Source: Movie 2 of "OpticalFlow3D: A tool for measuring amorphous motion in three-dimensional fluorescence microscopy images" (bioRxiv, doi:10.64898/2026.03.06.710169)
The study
The authors present software that calculates a motion vector at every voxel of a fluorescence time lapse from intensity changes in space and time, without segmenting objects, and try it on several biological samples.

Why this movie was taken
It is an example of applying the method to non-muscle myosin II in a live human U-2OS cell on fibronectin-coated glass, with no drug or other perturbation described. Left: spinning disk confocal image, single xy-plane, of transiently expressed mStayGold-RLC, which labels myosin II (white). Right: the calculated flow field of the same plane, coloured by direction relative to the cell centroid: red = inward (0 degrees), blue = outward (180 degrees), paler colours = angles in between. Colour shows direction, not speed. Vectors with low reliability are masked out. Volumes were taken every 45 s (11 z slices, 0.2 µm apart); playback is 6 frames per second. The clock is MM:SS and runs from 02:15 to 42:45. Scale bar 25 µm.

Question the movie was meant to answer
How does myosin II move in different parts of the cell relative to its centroid, and does this change over time as the cell changes shape?

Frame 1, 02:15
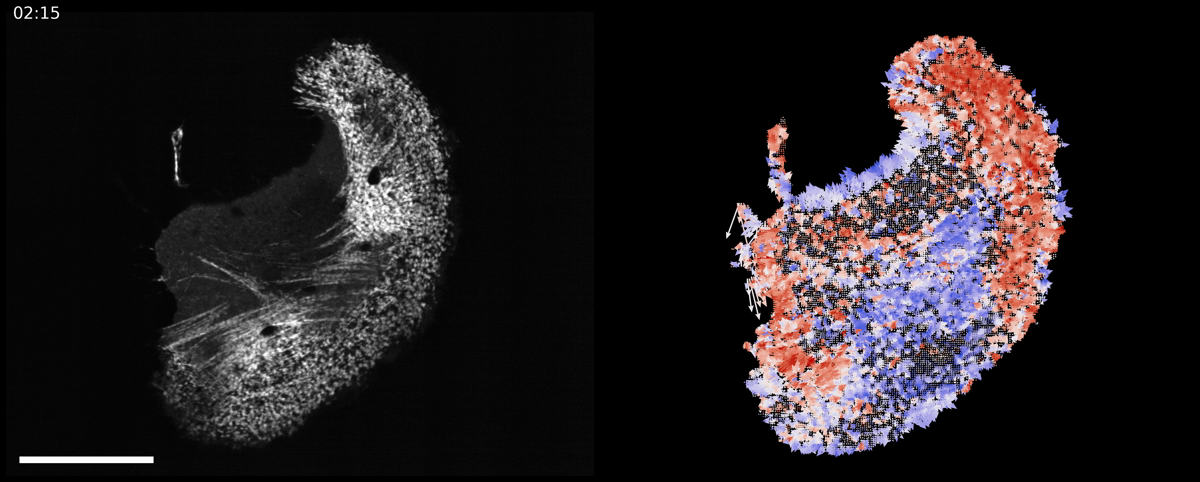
This U-2OS cell drives its shape and movement with actin and non-muscle myosin II. The regulatory light chain (RLC) is part of each myosin molecule; myosins assemble into bipolar filaments that pull on actin, and adhesions to fibronectin pass the force to the glass. In other spreading and migrating cells, myosin filaments assemble behind the leading edge, ride inward on retrograde actin flow and merge into bundles. The experiment asks where myosin follows that pattern and whether it changes as the cell reshapes.

The cell is already polarised into a crescent. Myosin puncta, probably single filaments or small clusters, pack the broad convex lamella, while stress fibres with aligned myosin cross toward the opposite, probably trailing, side. The region by the concave edge holds only dim, diffuse RLC, so few assembled filaments lie there in this plane.

Along much of the convex rim, especially the upper arm, myosin moves inward, as retrograde flow predicts. Deeper in, a large zone moves outward, while the fibre-rich opposite edge moves inward. Because direction is measured from the centroid, these last two could be one stream toward the convex side, meeting rim flow head-on; contraction pulling the rear forward is a plausible cause.

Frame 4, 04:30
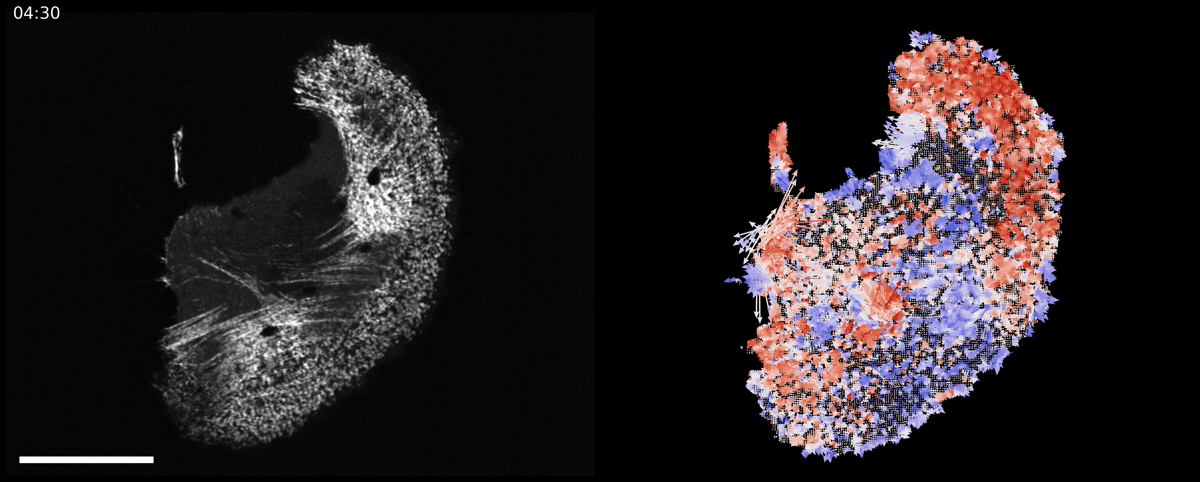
The cell keeps its crescent shape while the trailing side pulls in slightly and myosin motion there reorganises. The dim corner at the rear draws in by perhaps a micron or two, and long, mostly inward or sideways vectors appear there from 03:45. RLC puncta brighten along this corner at the same time, so local contraction by newly assembled filaments probably helps pull it in; a weakened adhesion giving way is also possible, although adhesions are unlabelled and vectors at such a faint edge are less secure.

Where the oblique stress fibre meets the main bundles, a patch of inward motion emerges at 03:45 and grows by 04:30. Myosin may be sliding or shortening these fibres, drawing them toward the convex side; being near the centroid, though, the patch's direction label could switch with only a small change in position. The strong inward domain at the lower rear becomes patchier, so pulling may be shifting between bundles.

Inward flow in the upper arm persists throughout, supporting sustained retrograde flow. Interior outward motion also continues, now more patchily, still consistent with a rear-to-front stream.

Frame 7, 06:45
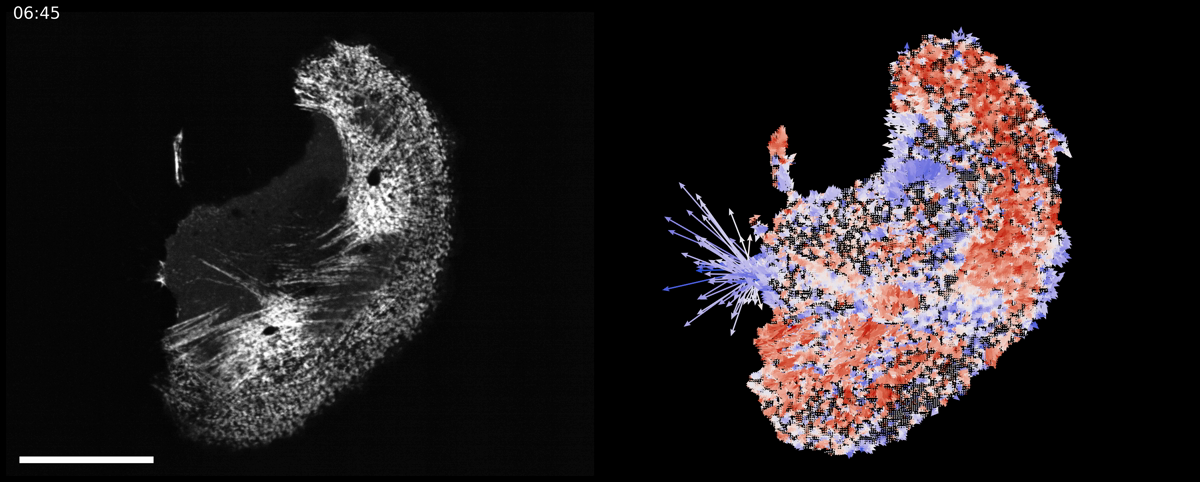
Myosin motion has become more convergent: inward flow now reaches further down the convex lamella and spreads through the lower lobe, while much of the interior outward zone breaks up. This weakens my idea of one sustained rear-to-front stream. RLC also brightens and condenses around the lower vacuole-like hole, where oblique and main fibres meet, as expected if contraction gathers myosin into a denser network; local filament assembly could add to it.

At the base of the upper arm, outward motion strengthens beside the concave edge while the convex rim still flows inward. The dim concave edge itself creeps outward there by somewhat under 1 µm over this interval, so slow spreading of that edge explains at least part of the outward label; myosin crossing the arm could add to it.

The inward and sideways vectors at the rear corner fade by 06:00. Just below, a fan of outward vectors lengthens as RLC brightens at a small edge tip, yet the edge advances only about 1 µm. Myosin accumulation there is likelier than fast protrusion, because optical flow can read local brightening as motion.

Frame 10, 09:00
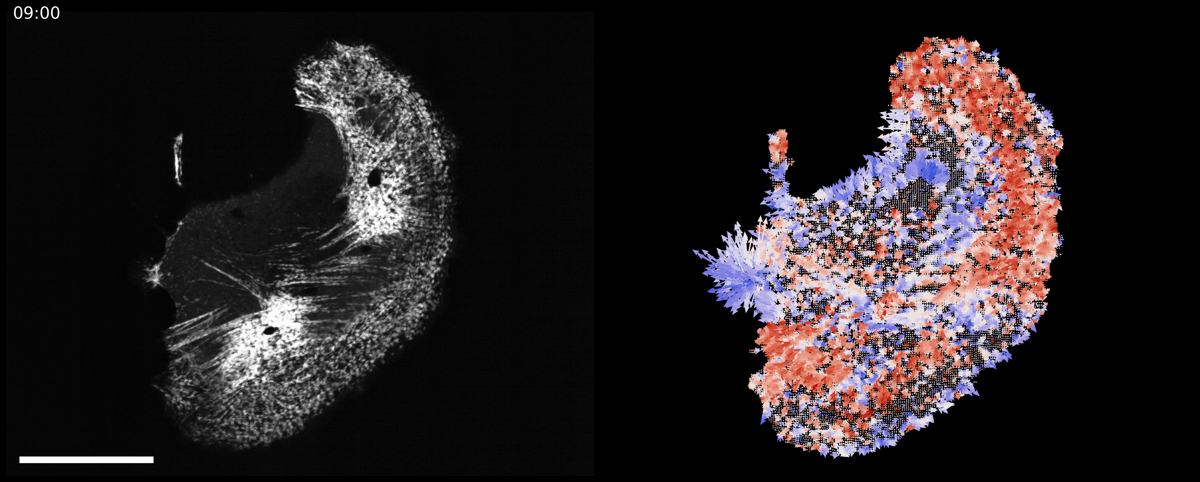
The cell now pushes out a small protrusion from its rear edge. The RLC-bright tip widens into a spiky patch extending roughly 2-3 µm beyond its earlier position, mostly by 08:15, and the outward fan becomes denser even as its longest vectors shorten. This corrects my earlier preference for accumulation alone: myosin brightening accompanies real edge advance. Local actin assembly probably drives it; the spiky outline fits a ruffle or filopodia-like extensions better than a smooth bleb, but actin is unlabelled.

Immediately below, myosin on the rear fibres keeps moving inward, so neighbouring stretches of the same edge are protruding and contracting independently.

RLC condenses further around the lower vacuole-like hole, supporting contraction into a dense network, with new filament assembly still possible. Inward flow persists along the upper and middle convex lamella but becomes patchier in the lower lobe. Along the concave edge, outward vectors join into a more continuous band. Near the arm base the dim edge keeps creeping outward, by between 1 and 2 µm since 02:15, so the band marks slow spreading of this side rather than myosin motion alone.

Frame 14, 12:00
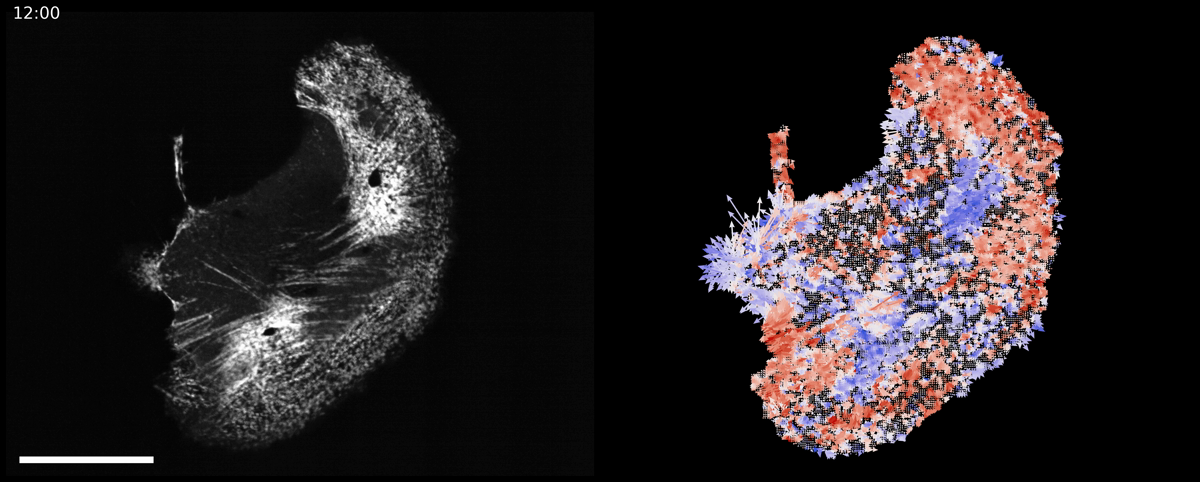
Myosin around the two dense nodes now creeps away from the cell centre. From about 10:30, outward patches grow over the RLC-rich regions beside both vacuole-like holes, while the upper and middle convex lamella and the rear fibres still flow inward. Material therefore converges on each node from outside, probably because tension is shifting toward the outer networks. The motion is very slow, well below 0.1 µm per minute, and the two holes stay about 35 µm apart, so filaments shift within the nodes without the nodes visibly separating. The lower node also looks less compact, with RLC spreading toward the lower rear, so the condensation I described has paused or partly reversed; some outward signal could reflect this redistribution.

At the rear, the protrusion spreads into a broader, dimmer fan while RLC increasingly outlines the cortex at its base. Myosin-poor, probably actin-driven membrane ahead of a contractile cortex would fit. The thin process beside it becomes visibly joined to the cell by RLC, and its flow turns almost wholly inward, suggesting myosin is drawn along a retraction fibre-like strand. The concave edge's outward band breaks up, so it was transient.

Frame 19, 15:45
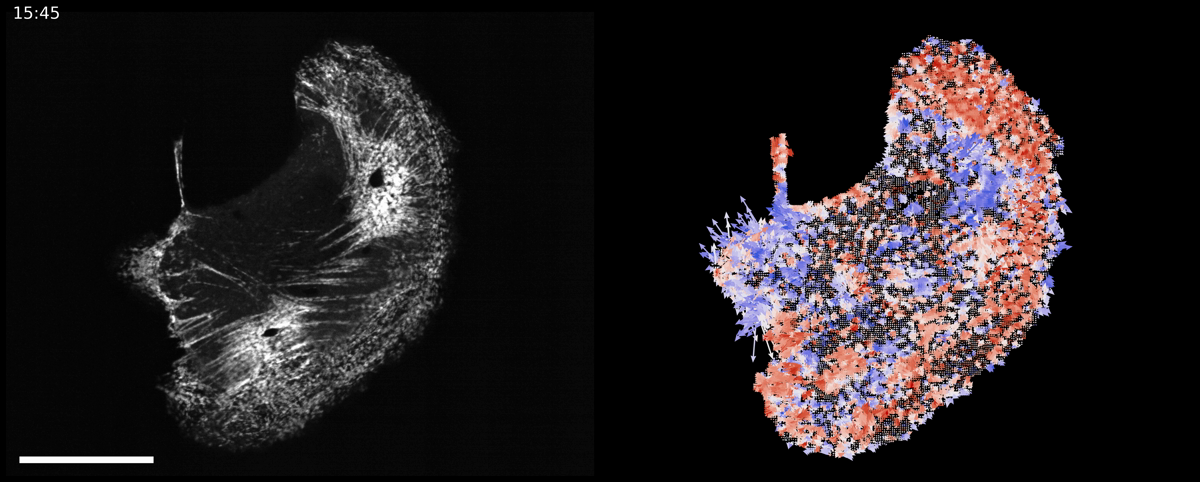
The rear protrusion is maturing from a myosin-poor fan into a contractile lamella-like region. It extends roughly another 2 µm, and RLC fills it with a bright meshwork instead of mainly outlining the cortex at its base. Outward motion still dominates, but inward patches appear near its tip from about 14:15, perhaps the start of local retrograde flow behind an actin-driven edge. An oblique fibre bends and now appears to link with the protrusion base, while outward motion spreads back along it before breaking up. Tension from new adhesions could be recruiting that fibre, though adhesions are unlabelled. Just below, where the rear fibres flow inward, the edge keeps withdrawing, so a notch deepens beside the advancing protrusion.

The lower node keeps loosening: RLC dims around its hole and resolves into separate fibres, and its outward patch fragments after 14:15. The upper node still moves outward against persistent inward lamellar flow. Along the thin process, RLC streaks slide toward the cell body, supporting myosin being drawn in. Its base is labelled outward from 13:30, possibly because RLC brightens where this material meets the cell edge.

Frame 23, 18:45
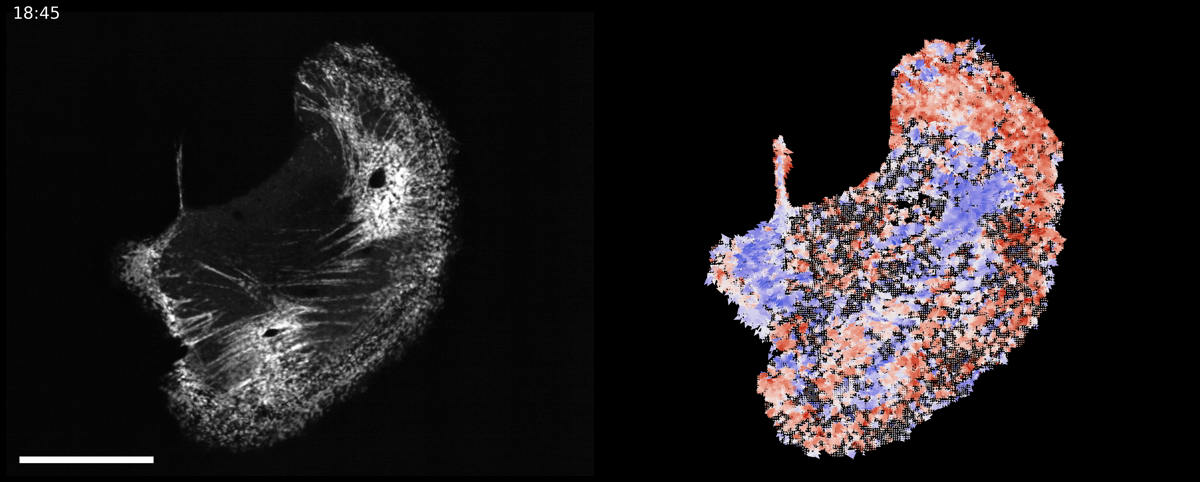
The rear protrusion settles from rapid spreading into two opposed myosin motions. Outward flow joins across most of its body by 18:00 and its longest vectors shorten, while the inward patches near its tip join into an inward rim by 17:15 that still holds at 18:45. This supports local retrograde flow starting behind the edge. Myosin carried in from the edge therefore meets a network drawn out from the protrusion's base, as in a compression zone, and the RLC meshwork between them grows denser within a smoother, blunter triangle. The tip advances little, about 1 µm; tension on new adhesions could be drawing the network outward, though adhesions are unlabelled.

Around the upper node, outward motion expands into a broad domain reaching the fibre ends below, while inward flow persists in the lamella outside it and spreads across the upper arm. This strengthens the picture of convergence there, with interior fibres probably pulled toward the convex side. The lower node shows no comparable domain; its motion stays mixed.

The thin process becomes fainter and narrower in RLC as its myosin keeps sliding toward the cell, with mainly inward flow.

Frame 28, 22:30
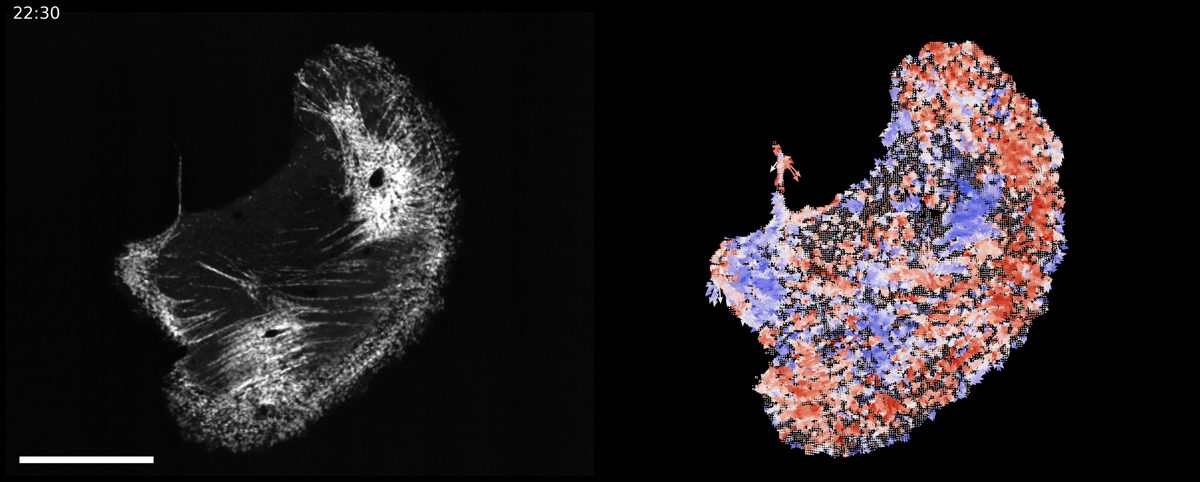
Myosin now converges on both nodes, with the lower one joining the pattern seen at the upper. Beside the lower vacuole-like hole, an outward patch gathers from 20:15 and persists, while inward motion across the lower rear lobe becomes almost uniform from 21:00 and inward flow strengthens along the lower convex lamella. At the upper node, outward motion contracts to a compact domain facing inward lamellar flow as RLC brightens there and along the bundle into the arm. Contraction concentrating existing filaments would fit, with new assembly also possible.

The tip of the rear protrusion has nearly stopped, but its lower flank still spreads, by nearly 2 µm, with a burst of long outward vectors there at 20:15. The inward rim persists at the tip while the body moves outward. RLC forms a firmer band along the edge, as expected if retrograde flow and the network drawn from behind compress myosin between them; adhesions probably stabilise the edge.

The thin process keeps losing RLC and its outer end draws back toward the cell. Its vectors stay mainly inward, so it is probably a retraction fibre being reeled in.

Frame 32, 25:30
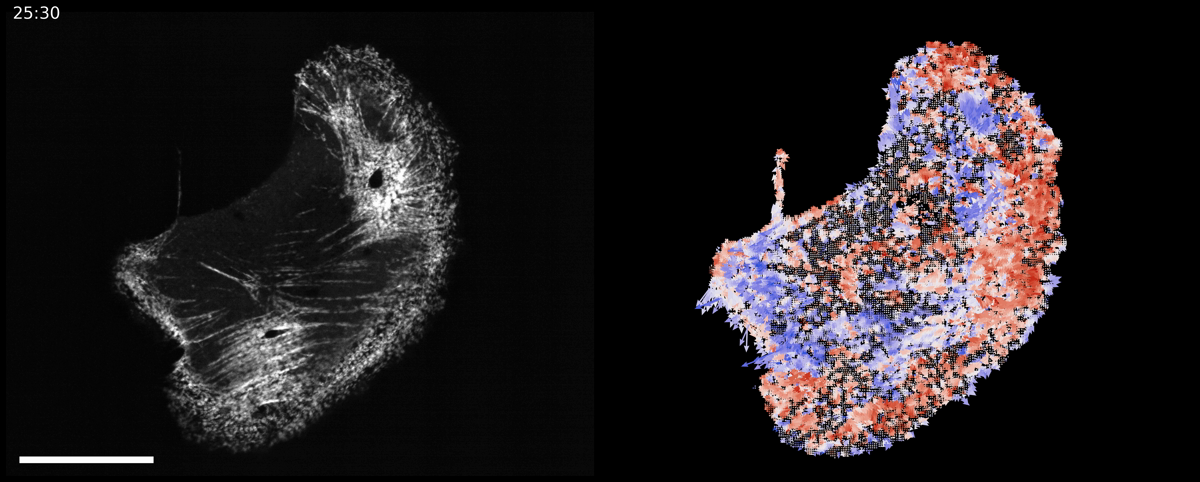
The interior network and the rear margin now part company. From 23:15 inward flow spreads through the mid-convex lamella and into the fibre ends between the nodes. By 24:45 an outward band runs past the lower vacuole-like hole to the rear edge, but it is not one stream: myosin around the hole creeps toward the lower convex side, whereas myosin at the rear margin moves toward the protrusion. The label is the same because both leave the centroid. Convergence between interior and lower convex lamella therefore continues, while the network behind the rear edge is being pulled the other way, perhaps by bundles anchored there. The lower rear lobe still flows inward beside it.

Longer outward vectors appear along the protrusion's lower margin as this flank advances by almost another micron, so the rear lamella is now spreading sideways rather than from its tip, where the rim still flows inward.

The upper node's outward domain shrinks as lamellar inflow persists, suggesting convergence there is easing. A separate outward patch forms from 24:00 around an RLC-poor gap in the arm; local network rearrangement is one explanation.

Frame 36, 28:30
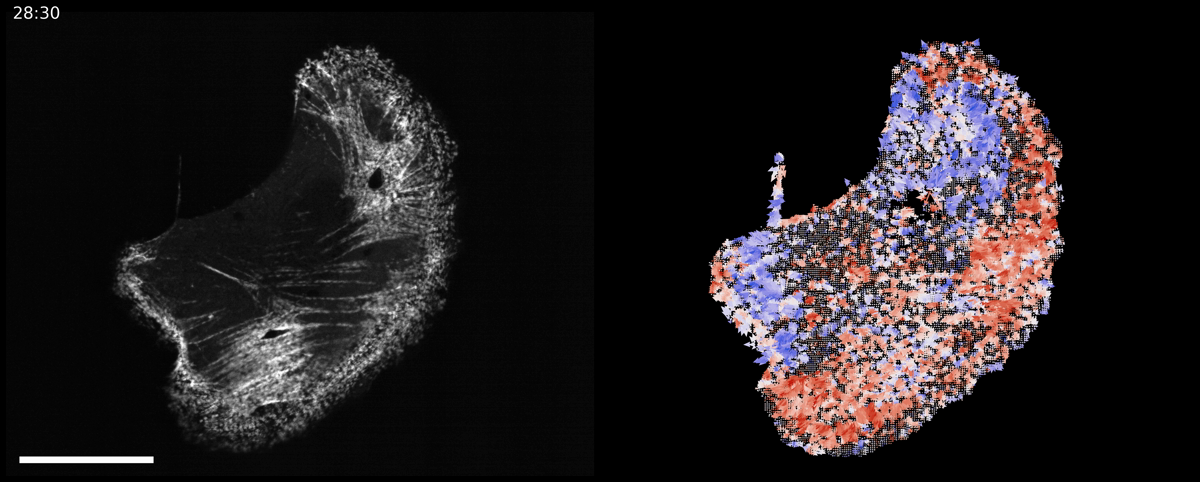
The cell's two halves begin to behave differently. In the lower half, the outward band past the lower vacuole-like hole fragments from 26:15 and retreats toward the rear edge, while inward motion spreads from the lower rear lobe across the lower fibres, most widely by 28:30. The balance of tension has probably shifted, leaving the lower network to draw toward the cell centre.

In the upper arm, the outward patch near the RLC-poor gap instead expands from 27:00 and joins the upper node's domain, so the easing I reported was temporary. RLC around that node dims by roughly a quarter and resolves into separate fibres as inward flow persists in the convex lamella outside. The node may be loosening outward or losing filaments; local dimming can itself bias the flow.

The rear protrusion holds its tip, with inward motion there and outward motion behind, but the edge below it advances by about 1 µm and begins to fill the notch toward the lower lobe. RLC follows as a brighter band along this edge, while the meshwork thins behind it. The outward-moving network is probably being gathered into a contractile bundle parallel to a still-spreading edge.

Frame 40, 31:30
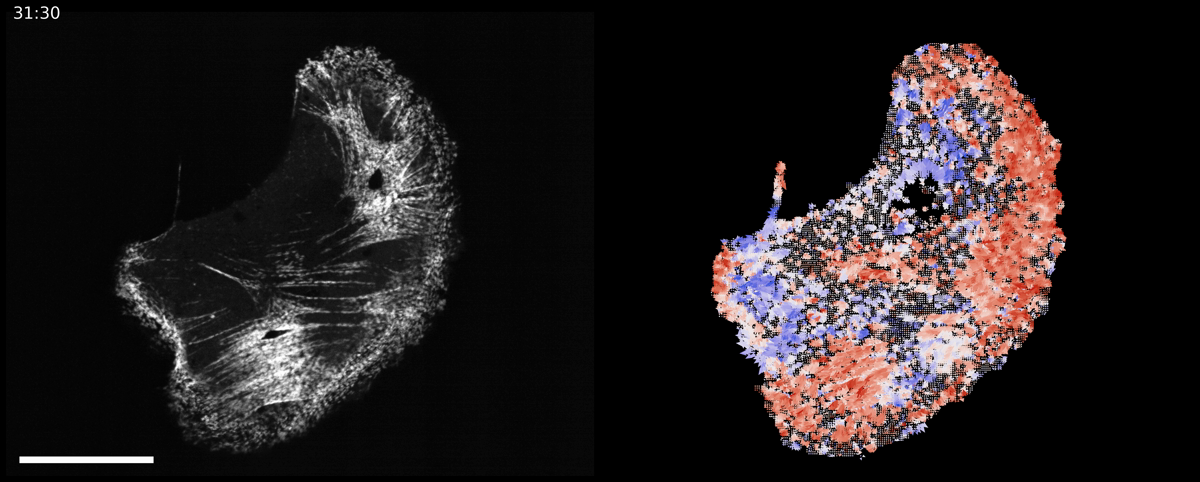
Retrograde flow now organises the convex lamella into one almost continuous inward-moving band. From 29:15 it widens from the rim into the network behind, and by 31:30 it joins the upper arm to the mid-lamella, while the convex edge stays nearly still. Actin assembly at the edge, balanced by myosin-driven inward flow, would explain motion without net advance.

In the upper arm, the outward domain breaks up and shrinks, leaving mainly a cap on the far side of the vacuole-like hole. RLC brightens around this node and along the bundles into the arm, so the loosening I suggested at 28:30 was not sustained. Compaction of incoming filaments is likely, although RLC also brightens at the lower node, so a small focus change could contribute.

The lower rear lobe keeps moving inward, but between it and the convex lamella a patch of mostly sideways motion appears at 30:00 and persists. The two inward streams probably meet and deflect there. The protrusion's tip remains stalled, still inward at its rim and outward behind. The notch below it continues to fill, by roughly another micron, and myosin along the protrusion's lower flank turns inward from 30:45, as retrograde flow behind an advancing edge would look.

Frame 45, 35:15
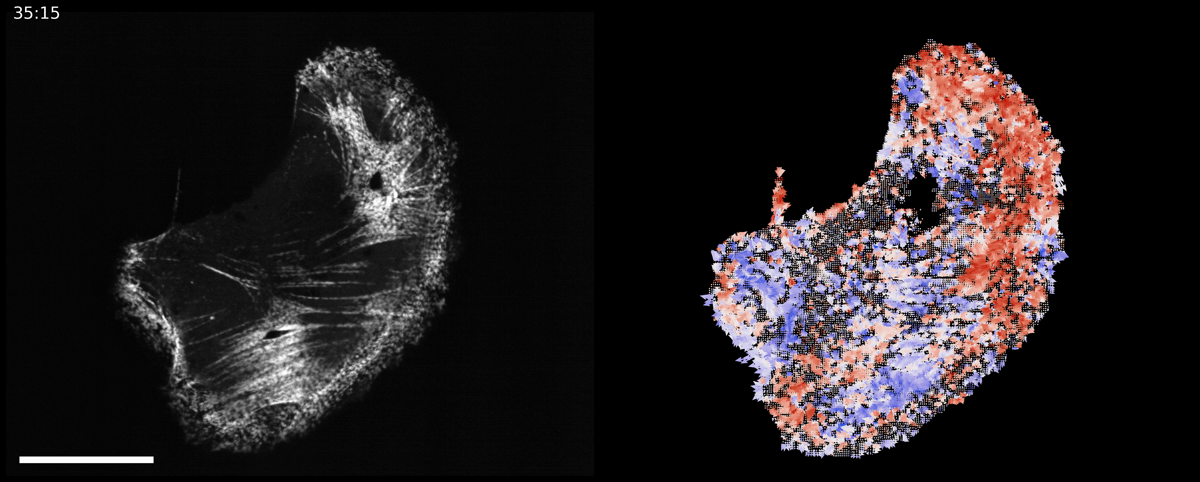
The lower network reverses course: myosin that was drawing toward the cell centre now moves sideways or outward, toward the lower convex edge. The inward domain within the lower lobe breaks up after 33:00, and by 34:30 an outward patch fills much of it, although the lobe's rear margin still flows inward. The fibres between the nodes lose their inward motion too, turning mostly sideways or outward, so they probably shift laterally as tension on the lower side rises. Because inward flow also spreads through the upper arm, a slight whole-cell shift or stage drift could add to this pattern.

The lamellar band I called almost continuous narrows and is lost along its lower part, while retrograde flow persists through the arm and mid-lamella. The arm's outward domain shrinks and pales as RLC stays concentrated in its bundles, which favours compaction over loosening.

The rear protrusion's inward rim persists to 34:30 and thins only at 35:15, with outward motion behind it. The edge below keeps advancing by about 1 µm as RLC broadens behind it. A thin inward margin returns along the concave edge and persists from 33:00; the dim edge there draws in by a few tenths of a micron, supporting slow retraction.

